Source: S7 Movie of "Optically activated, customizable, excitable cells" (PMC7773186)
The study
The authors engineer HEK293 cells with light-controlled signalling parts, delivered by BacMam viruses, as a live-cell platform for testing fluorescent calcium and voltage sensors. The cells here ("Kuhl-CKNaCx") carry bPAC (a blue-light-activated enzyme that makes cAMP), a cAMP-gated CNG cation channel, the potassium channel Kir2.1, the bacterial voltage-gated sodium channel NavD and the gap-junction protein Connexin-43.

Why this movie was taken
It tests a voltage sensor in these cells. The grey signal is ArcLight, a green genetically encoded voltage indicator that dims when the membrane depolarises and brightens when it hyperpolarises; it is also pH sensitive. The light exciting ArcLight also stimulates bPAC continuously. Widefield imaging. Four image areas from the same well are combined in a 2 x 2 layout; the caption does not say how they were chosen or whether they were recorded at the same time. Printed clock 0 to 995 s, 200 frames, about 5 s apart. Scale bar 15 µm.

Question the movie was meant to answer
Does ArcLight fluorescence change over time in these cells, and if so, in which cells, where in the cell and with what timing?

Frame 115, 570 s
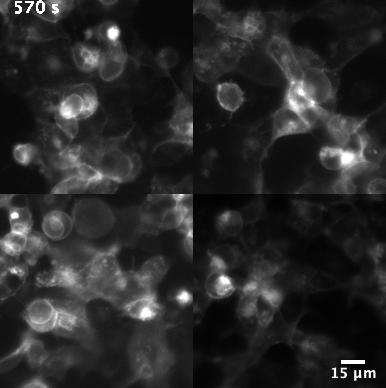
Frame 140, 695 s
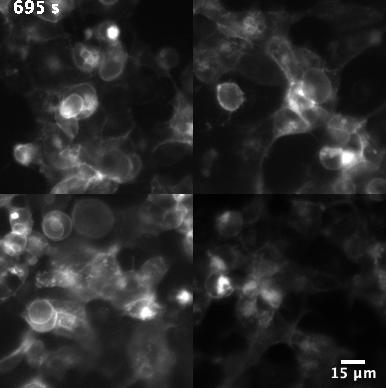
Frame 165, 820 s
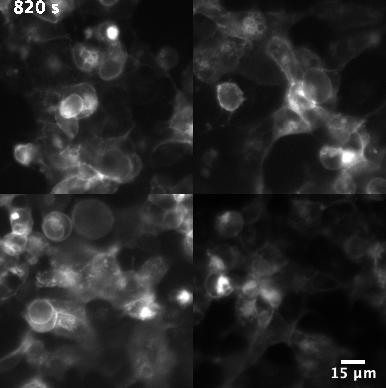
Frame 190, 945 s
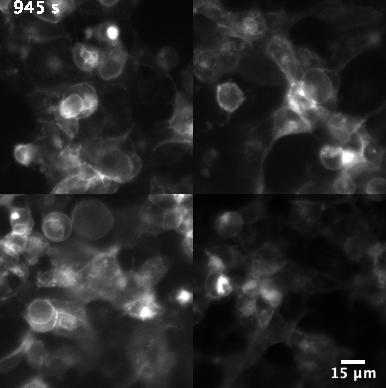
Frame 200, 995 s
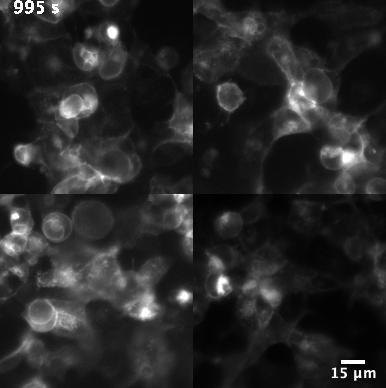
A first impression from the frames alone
Fast repeated dips confined to part of one cell. The notes record a drop of about 20% in one frame at 885 s and again at 920-925 s, each recovering in 5-10 s. These are the fastest cell-specific events in the movie and the nearest candidates for spikes. The puzzle is that only part of the cell dims: a compact HEK cell should be nearly isopotential (established knowledge), so a voltage change should appear wherever surface sensor dominates. The dipping part may be a separate overlapping cell, or the rest may be masked by internal sensor. Alternatively the events are not voltage at all, but local pH changes, vacuole movement or contact with the outside.

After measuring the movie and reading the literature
Patches inside one cell briefly blink darker
In one kidney-derived cell carrying a glow protein sensitive to voltage and acidity, patches inside the cell went darker ten times in about 17 minutes, mostly for a single 5-second frame and at changing or recurring places, which does not look like an ordinary whole-cell voltage spike; the cause was not tested.

The cause is untested: this movie has no pH, Ca2+ or electrical record, and samples only every 5 s. What is seen is local dimming in one cell.

The cell is granular and vacuolated, at the top of the second area. At 885 s, and over two frames at 920-925 s, a patch about 14 x 11 um loses 10-15% of its light, its core 18-27%, and mostly recovers one frame later. Neighbours do not change, the area shifts by at most 0.04 px and sharpness is steady. The lost light does not reappear within 20 px. Stage movement, global focus, lamp flicker and compression explain it poorly.

The first reader missed earlier events. Between 275 and 505 s the same cell has eight smaller one-frame dips of 7-13%, making ten events in all; four fall at one site and two at another. Of 77 bright control points, 76 are clean. A few isolated detections occur elsewhere, including an 11% dip at frame 45. S6, the only testable second ArcLight movie, shows none, though it recovers 30 of 30 injected 15% dips; weaker dips were not tried.

The changing place matters most. One fixed mask of internal sensor, or one overlapping cell, should dim the same outline each time. Instead sub-patches dim separately, and the brightest part of the cell stays level in the late events. A compact cell should be nearly isopotential (established knowledge), so this argues against a surface spike. Against me, the large events follow the cell's right edge, the rim partly dims, and an overlapping cell remains possible for those two.

I infer a local chemical event, perhaps a pH drop. In plants, transient ArcLight dimming was attributed to pH. The source shows unexplained local Ca2+ flashes in related cells, and HEK puffs arise at fixed sites, but are smaller and briefer. The strongest rival is a brief mechanical change: the cell shows an apparent 0.16 px shift and lower texture correlation in event frames, which a dip alone could also cause.

The passages read describe slow depolarisations, and Fig 7 plots no such dips. Compared with the plant ArcLight work, what is left as new is unprompted, recurring, patch-sized dimming in one mammalian cell. Faster two-colour imaging with a voltage-dead ArcLight and a pH or Ca2+ sensor would decide it.

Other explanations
1. Local mechanical event (bulge, local defocus, dark vacuole passing). For: vacuolated cell; apparent local shift up to 0.16 px at frame 178 against 0 before; texture correlation in event frames 0.93-0.96, below or near the 5th percentile 0.966; texture across frame 75 slightly low. Against: no bright counterpart within 20 px, structure mostly returns. A dip changes pattern by itself, so these tests do not exclude it. 22%.
2. Separate overlapping cell that spikes. For: three large frames share a map (r 0.81-0.84) with a cell-following right edge. Against: small events dim different sub-patches, partly outside it. 10%; not excluded for the two late events alone.
3. Whole-cell action potential with a fixed mask of internal sensor. For: engineered excitable cell, right sign, source says about 4 s, rim partly dims. Against: dimmed place changes. Different mixtures of voltage and optical events are not excluded. 8%.
4. Shadow of drifting debris. For: multiplicative blob fits marginally better in all eight frames fitted, and a smooth attenuation crosses the vacuole. Against: returns to the same sites, 76 of 77 control points clean, short tails. 6%.
5. Stage, lamp, compression. Neighbours unchanged, not block-shaped. 2%.

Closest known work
Nearest opened: PMC4603945 (passages): ArcLight dims transiently at plasma and nuclear membranes of plant root cells after external ATP, attributed to pH. Same sensor and sign; differs in being stimulated and in plant membranes. Left as new: unprompted, patch-sized, recurring dimming in 1 mammalian cell.
PMC7773186 (source, passages): local Ca2+ flashes in related HEK cells; sparse and one-signed, but a Ca2+ sensor and brightening.
PMC5702060 (passages): Ca2+ puffs at immobile HEK293 sites; recurrence is alike, but Ca2+ dye, TIRF, smaller and briefer.
PMC3877367 (passages): spiking HEK cells used with ArcLight; about 3 Hz spikes and waves, not patches.
PMC4242678 (abstract only): ArcLight's voltage signal and pH sensitivity.
PMC4282566, PMC4094512 (not opened, search text): Ca2+ rises with pH changes via PMCA, no ArcLight.

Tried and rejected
Frames 18 and 72 are whole-frame changes and were excluded (controls skip frames 17-19 and 71-73). Two earlier detectors and the unscaled map in a check were noisy or biased: they gave many hits elsewhere and both signs. The detector used instead was tuned after seeing the events, and the site traces sit on positions taken from the same data, so site recurrence is descriptive. Injections were 15% dips, sigma 4 px; sensitivity to 7% dips was not tested. Multiplicative and additive fits did not discriminate. Rises against the reading: +4.4% at frame 183 (main site), +4.5% at frame 64 (site D), +6-8% at site C during the large events (probably because its reference ring dipped). Weak hits at 65, 66, 76, 94, 95, 99 not counted.

